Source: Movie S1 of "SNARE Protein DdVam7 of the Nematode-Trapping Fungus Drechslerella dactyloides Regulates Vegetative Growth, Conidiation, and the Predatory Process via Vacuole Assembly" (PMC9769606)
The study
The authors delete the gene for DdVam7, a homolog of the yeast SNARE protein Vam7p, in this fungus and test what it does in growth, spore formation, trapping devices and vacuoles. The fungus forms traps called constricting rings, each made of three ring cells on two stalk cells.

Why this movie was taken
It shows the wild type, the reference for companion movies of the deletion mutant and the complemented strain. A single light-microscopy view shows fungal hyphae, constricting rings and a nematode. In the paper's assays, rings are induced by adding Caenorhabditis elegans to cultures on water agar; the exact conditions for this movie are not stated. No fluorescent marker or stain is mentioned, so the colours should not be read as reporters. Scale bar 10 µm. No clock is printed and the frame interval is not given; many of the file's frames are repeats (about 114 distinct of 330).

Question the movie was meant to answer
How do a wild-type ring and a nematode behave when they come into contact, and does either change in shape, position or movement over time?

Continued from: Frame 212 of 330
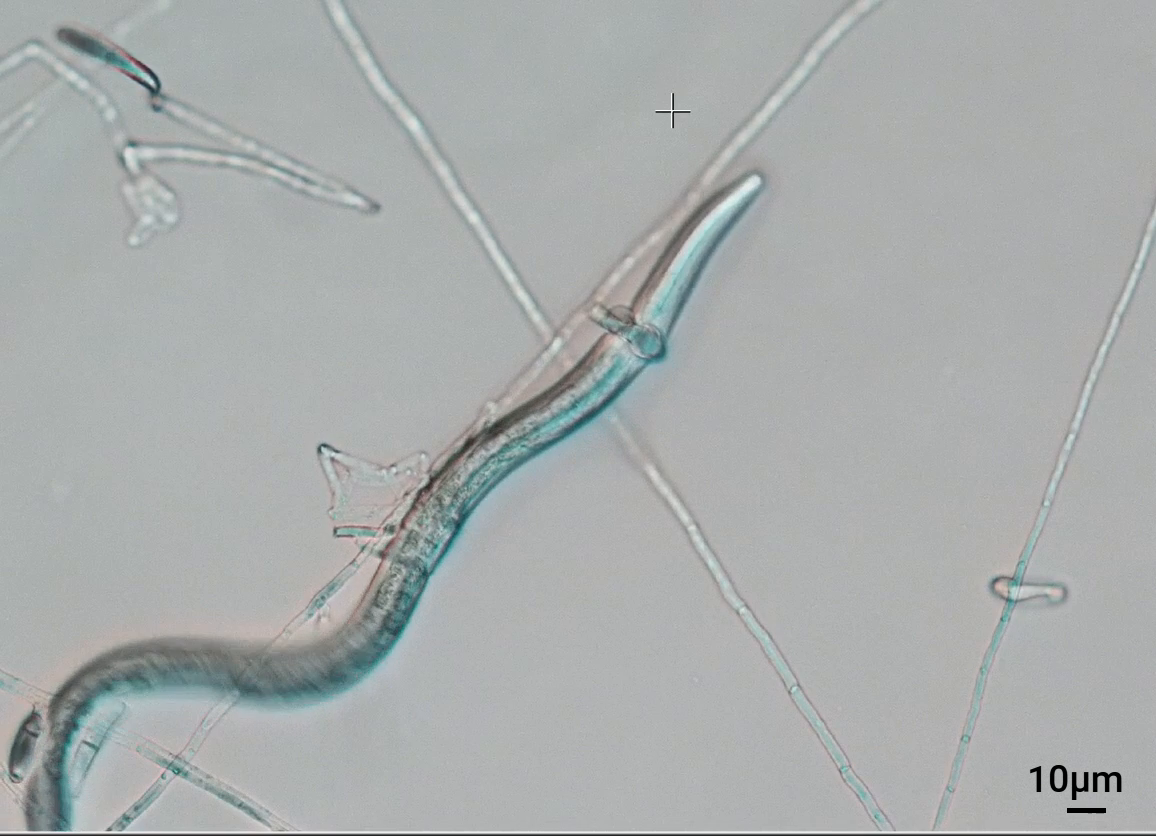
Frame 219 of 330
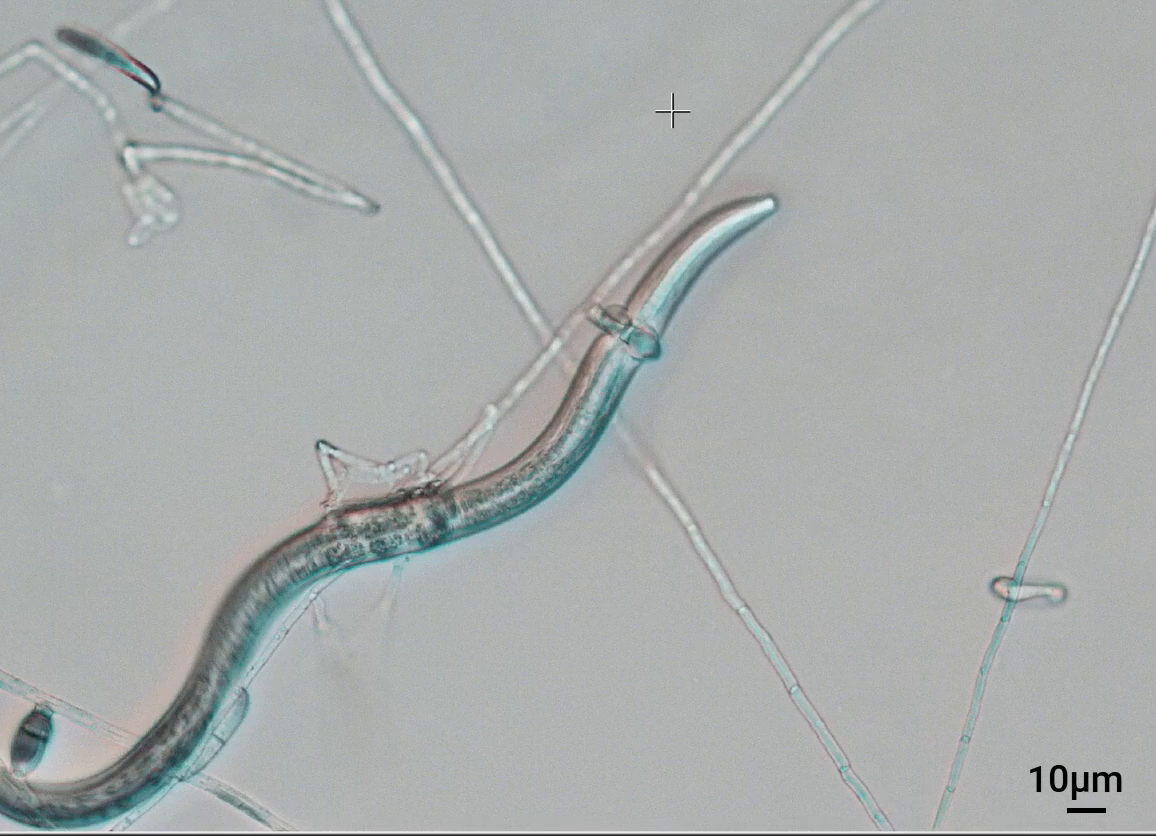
The nematode goes on creeping its bends toward the ring, and the ring does not let go. Through frame 217 the rear curves move only a few to about 10 µm toward the trap in small steps, so the backing-out wave is slow here, while the segment just behind the ring stays nearly straight. The abruptly different posture in the last image should not be read as a stroke: it is out of sequence in the file, a stray copy of an image from elsewhere, and the neighbouring images join smoothly without it.

The front end changes little, so this interval gives no new evidence of bending ahead of the trap. About 50 µm still lies beyond the ring, which shifts less than 1 µm. Its lobes stay about 8 µm thick and the stalk-side dip in the worm's outline remains, as expected of inflated cells that are simply holding. The empty ring is unchanged.

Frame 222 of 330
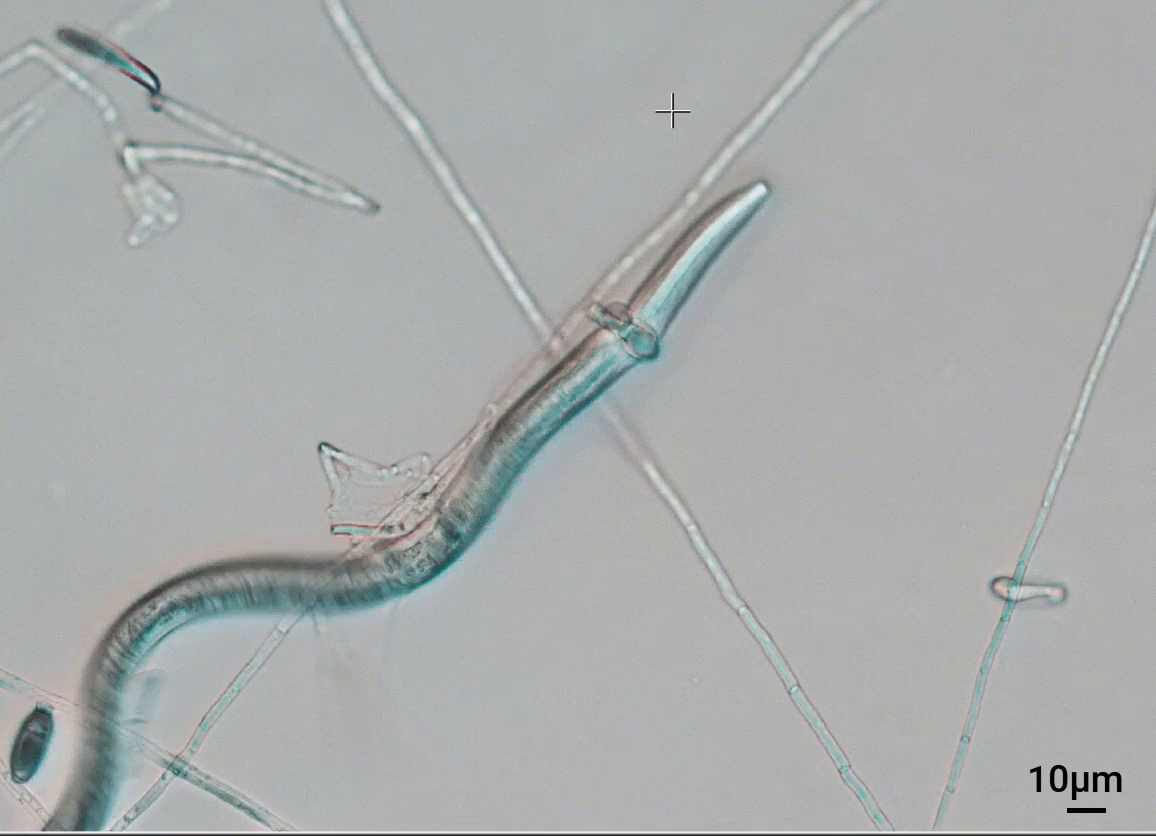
The nematode moves its bends further toward the ring, which still anchors its front end. Compared with the last in-sequence posture, the clearest rear curves lie about 15–20 µm closer to the trap and the rear body has swung sideways toward the angular structure, while the segment just behind the ring stays nearly straight. The wave therefore keeps the direction expected for backward crawling if this end is the head; the apparent throw away from the ring comes only from comparing with the out-of-sequence image.

The front end remains nearly straight. About 50 µm remains beyond the ring, which barely moves, while a loose, septate, spore-like body in the hollow of the rear curve is carried along by about 13 µm. The muscle force therefore swings the free body without pulling it through the trap. The ring cells remain rounded and thick and the stalk-side cuticle stays indented, consistent with sustained inflation. The empty ring is unchanged.

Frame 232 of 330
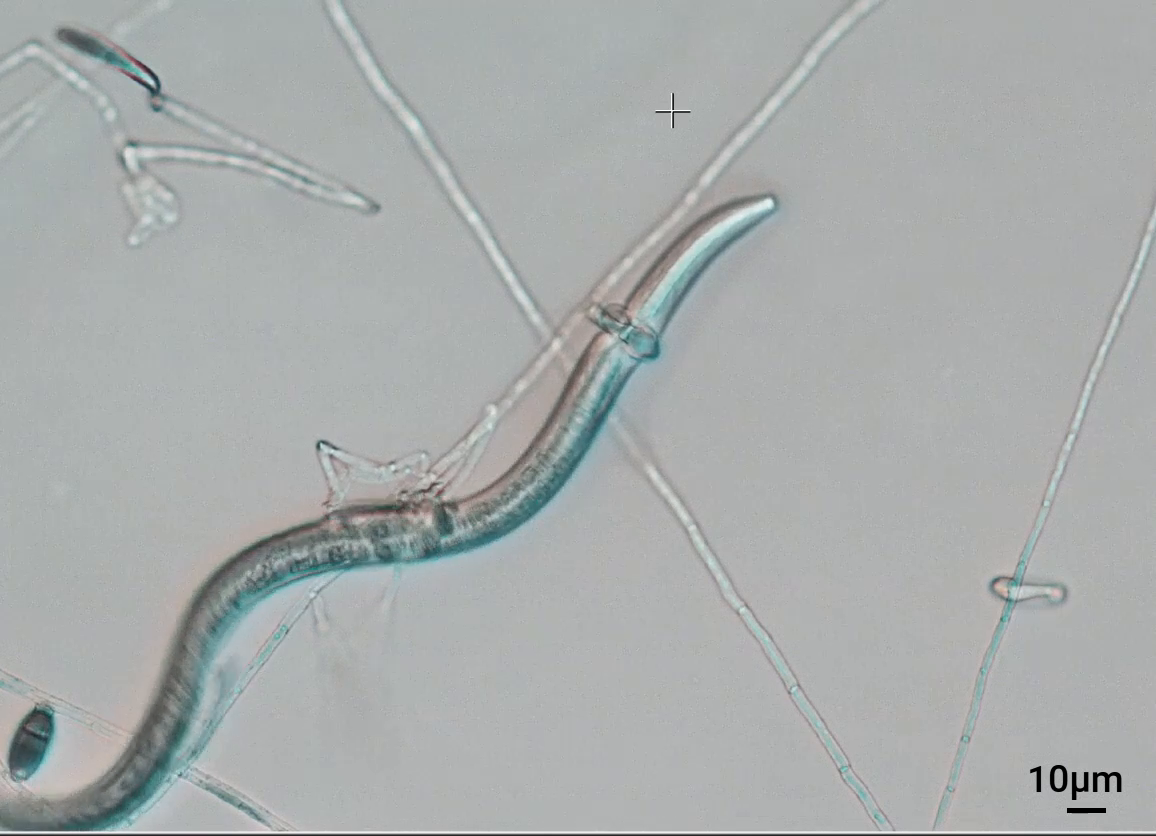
The nematode sends another gradual bending wave toward its leading end, and the ring still does not let it withdraw. Each rear curve shifts about 25 µm toward the trap in small, continuous steps. The segment behind the ring goes from nearly straight to a smooth arch, while the rear body sweeps over the base of the angular structure. If the leading end is the head, this is the direction expected for backward crawling.

The front end now curves away from the hypha, so muscle ahead of the ring still works. About 50 µm remains beyond the trap, which barely moves. The ring cells show no clear further thickening or relaxation, as expected if they are already inflated and simply holding, and the stalk-side dip in the cuticle persists. The empty ring is unchanged.

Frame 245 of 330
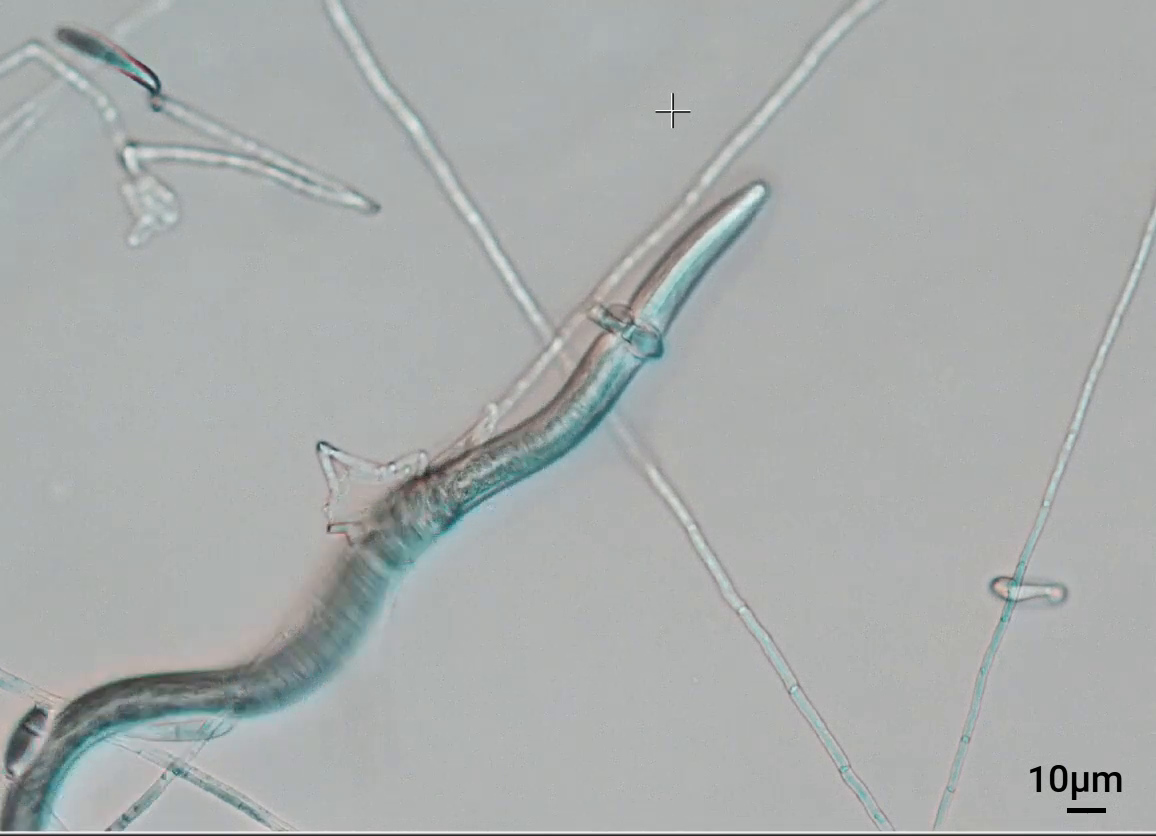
The nematode's backing-out wave slows, and the ring still anchors its front end. Through frame 240 the arch behind the trap creeps from about 63 to 37 µm from it, and the next curve follows by some 15 µm, in steps that get smaller. The arch is therefore crowding up against the fixed point. The blurred, S-shaped posture that ends the interval is not a jerk: it is a stray copy of an image from elsewhere in the file, and the small backward slip just before it is probably another misplaced image.

The front end keeps its gentle curve away from the hypha. About 50 µm still lies beyond the trap, and a pale, septate body, probably a conidium, is nudged along in the hollow of the rear curve. The ring shifts less than 1 µm, its lobes stay thick and the stalk-side cuticle remains indented, consistent with sustained inflation. The empty ring is unchanged.

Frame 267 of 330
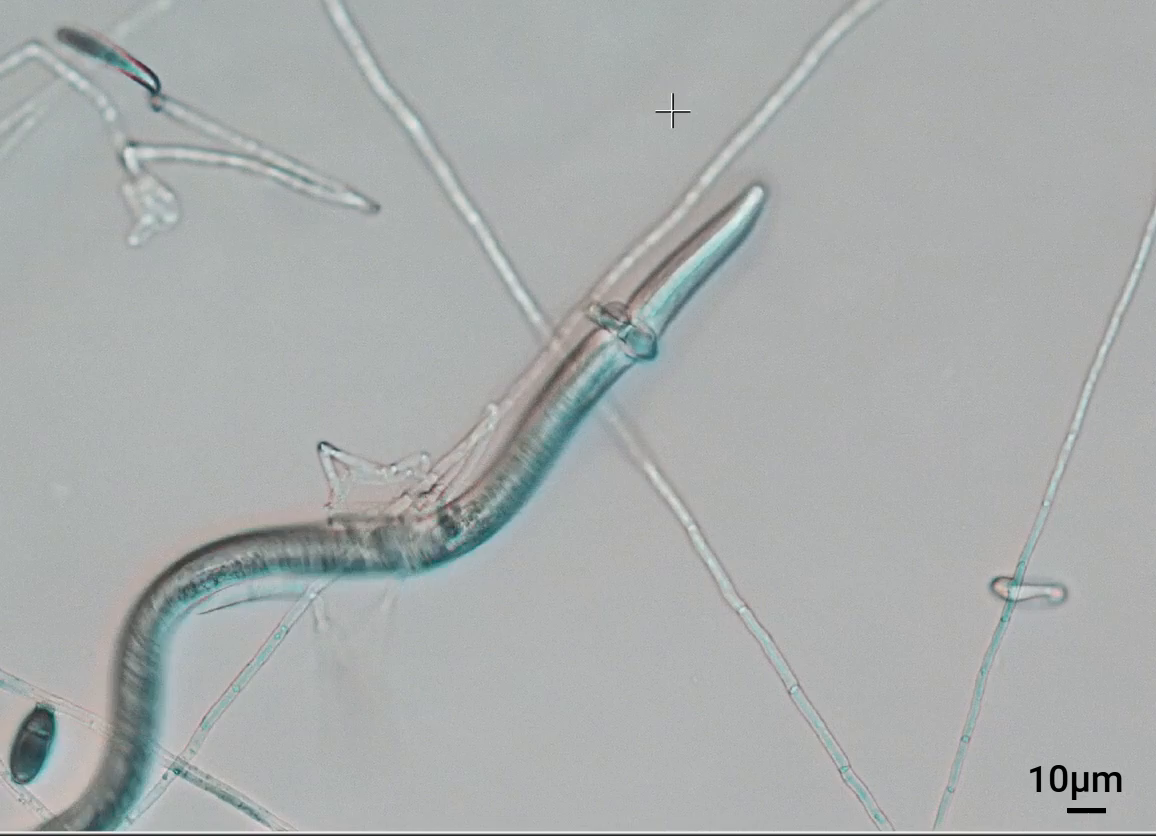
The nematode nearly rests, then gradually picks up its next backing-out stroke, and the trap still does not give. Early in the interval the body hardly moves and sharpens, with its arch about 28 µm behind the ring. The rear then moves more with each step until it blurs, and by frames 262–265 the far curve has shifted roughly 20–25 µm toward the trap. Bends travelling toward the leading end fit repeated backing-out strokes if that end is the head. The pause could reflect fatigue or the gap between strokes, and one pause cannot separate these. The deep S in the last image is a stray copy from elsewhere in the file, not a sudden swing.

The front end straightens slightly, so it is not paralysed. About 48–50 µm still lies beyond the ring, which shifts less than 1 µm. Its lobes stay thick and the stalk-side cuticle remains indented, consistent with sustained inflation.

The pale conidium-like body stays almost in place while the worm moves past it, which suggests it is loose. The empty ring is unchanged.

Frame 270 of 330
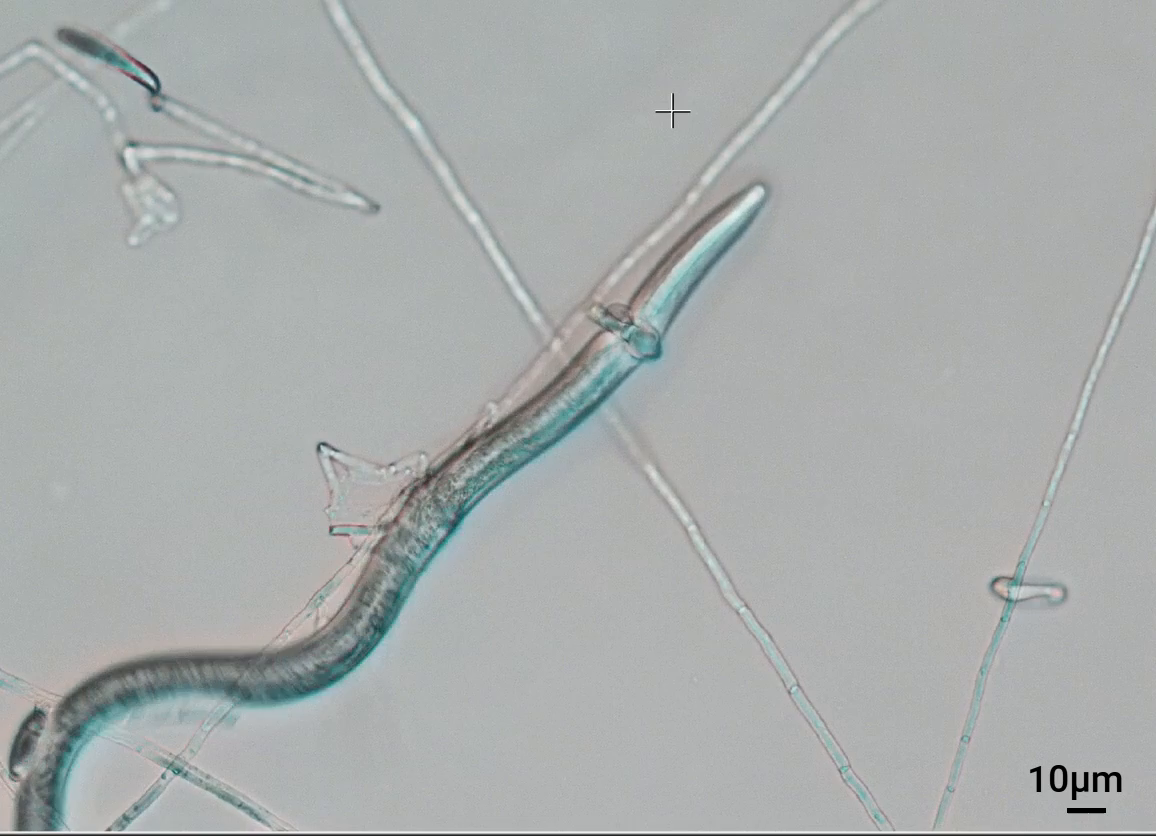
The nematode's backing-out wave keeps coming, and the trap still holds the animal at the same point. Compared with the last in-sequence posture, the rear curve lies about 20–25 µm closer to the ring, and the arch that sat behind the trap has flattened against it, leaving that segment nearly straight. An arch that fades as the next curve arrives is what a wave travelling toward the trapped end would do on reaching a fixed point. The body has not fallen back: it only seems to have done so beside the out-of-sequence image.

The front end stays nearly straight. About 50 µm still lies beyond the ring, which shifts less than 1 µm. Its lobes remain thick. With the body almost straight through the ring, the stalk-side cuticle still dips inward by about 4 µm, so the dip is constriction and not just a bend. The empty ring is unchanged.

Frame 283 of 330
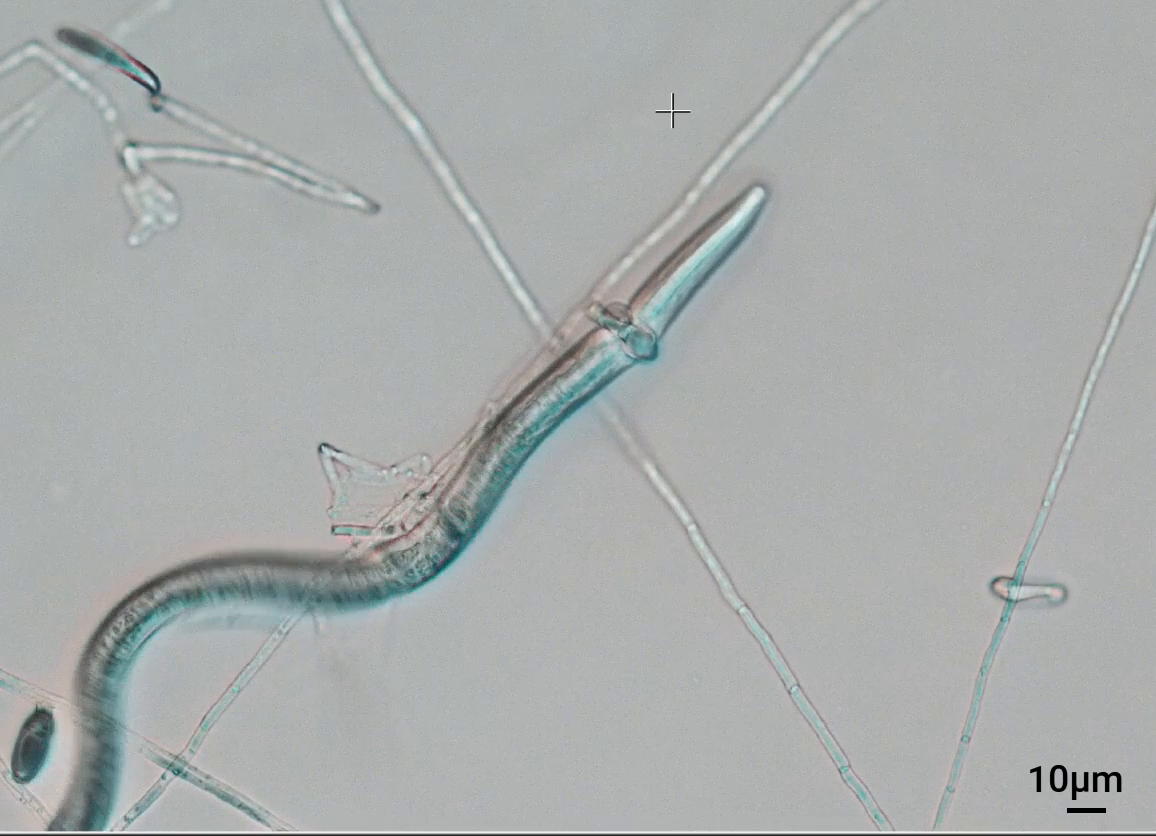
The nematode carries its backing-out wave on toward the trap, and the ring again resists it. Both rear curves travel about 30 µm toward the trap in small steps, and the nearly straight segment behind the ring regains an arch as the next bend arrives. The smooth advance shows that rear muscle is still working and that the wave has kept its direction.

The front end stays almost straight, so the bending does not visibly pass the ring. The trap may be blocking its spread, but the front could simply be between bends. About 50 µm still lies beyond the ring, which moves about 1 µm or less. Its lobes remain thick and the stalk-side cuticle stays indented, consistent with held inflation, and the empty ring is unchanged.

The pale septate body keeps pace with the hollow of the rear curve, moving by nearly 30 µm, and now lies nearer the ring along the worm, so it is probably swept by the bend, not glued to the cuticle.

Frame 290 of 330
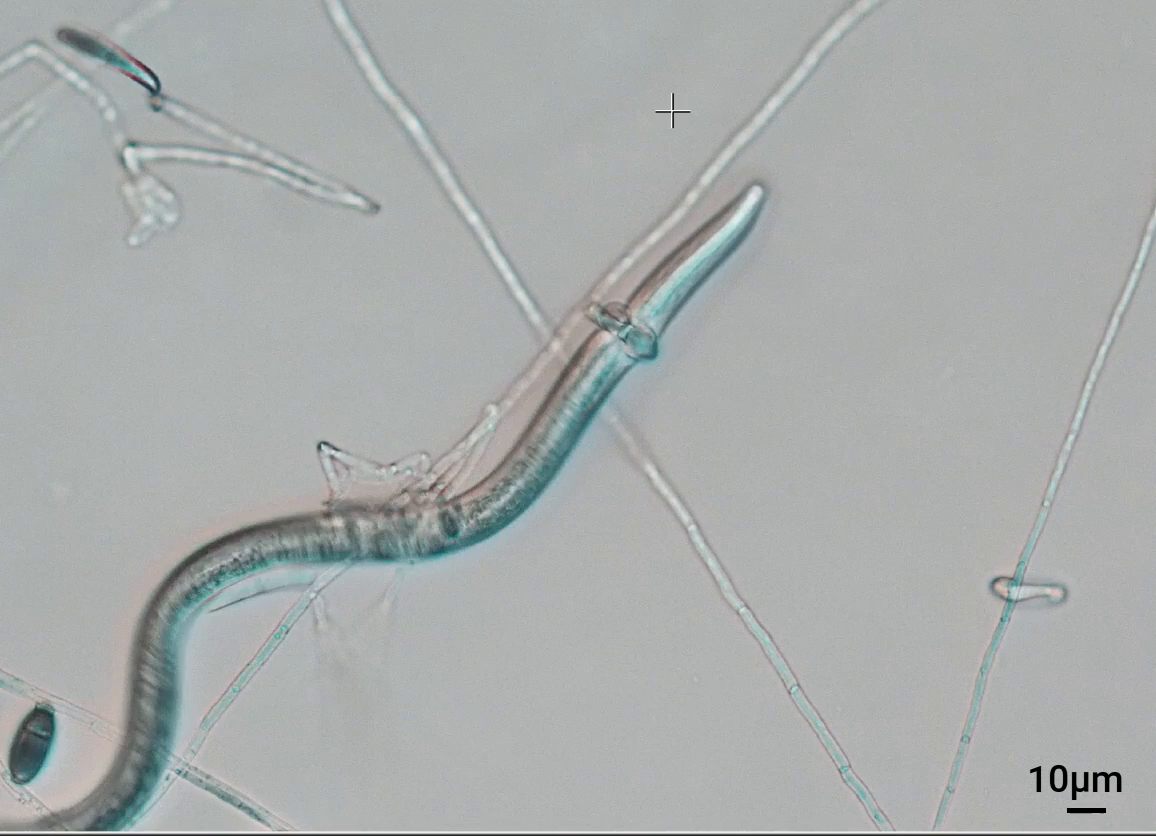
The nematode carries the same backing-out stroke further, and the ring still takes the load without slipping. Both rear curves advance another 12–15 µm or so toward the trap in small, fairly even steps, and the body just behind the ring bows farther from the hypha, uncovering part of it. This looks like a slow wave of body-wall contraction travelling toward the leading end, so the animal has not given up or become paralysed behind the trap.

The front end gains only a slight curve and its tip barely moves, so the bend largely stops at the ring. The trap may block it, or too little time may have passed. About 50 µm remains beyond the ring, which shifts less than 1 µm with its lobes still thick and the stalk-side cuticle indented, consistent with held inflation. The empty ring is unchanged.

The pale septate body is carried about 10 µm further in the hollow of the rear curve, so it still broadly keeps pace with the bend.

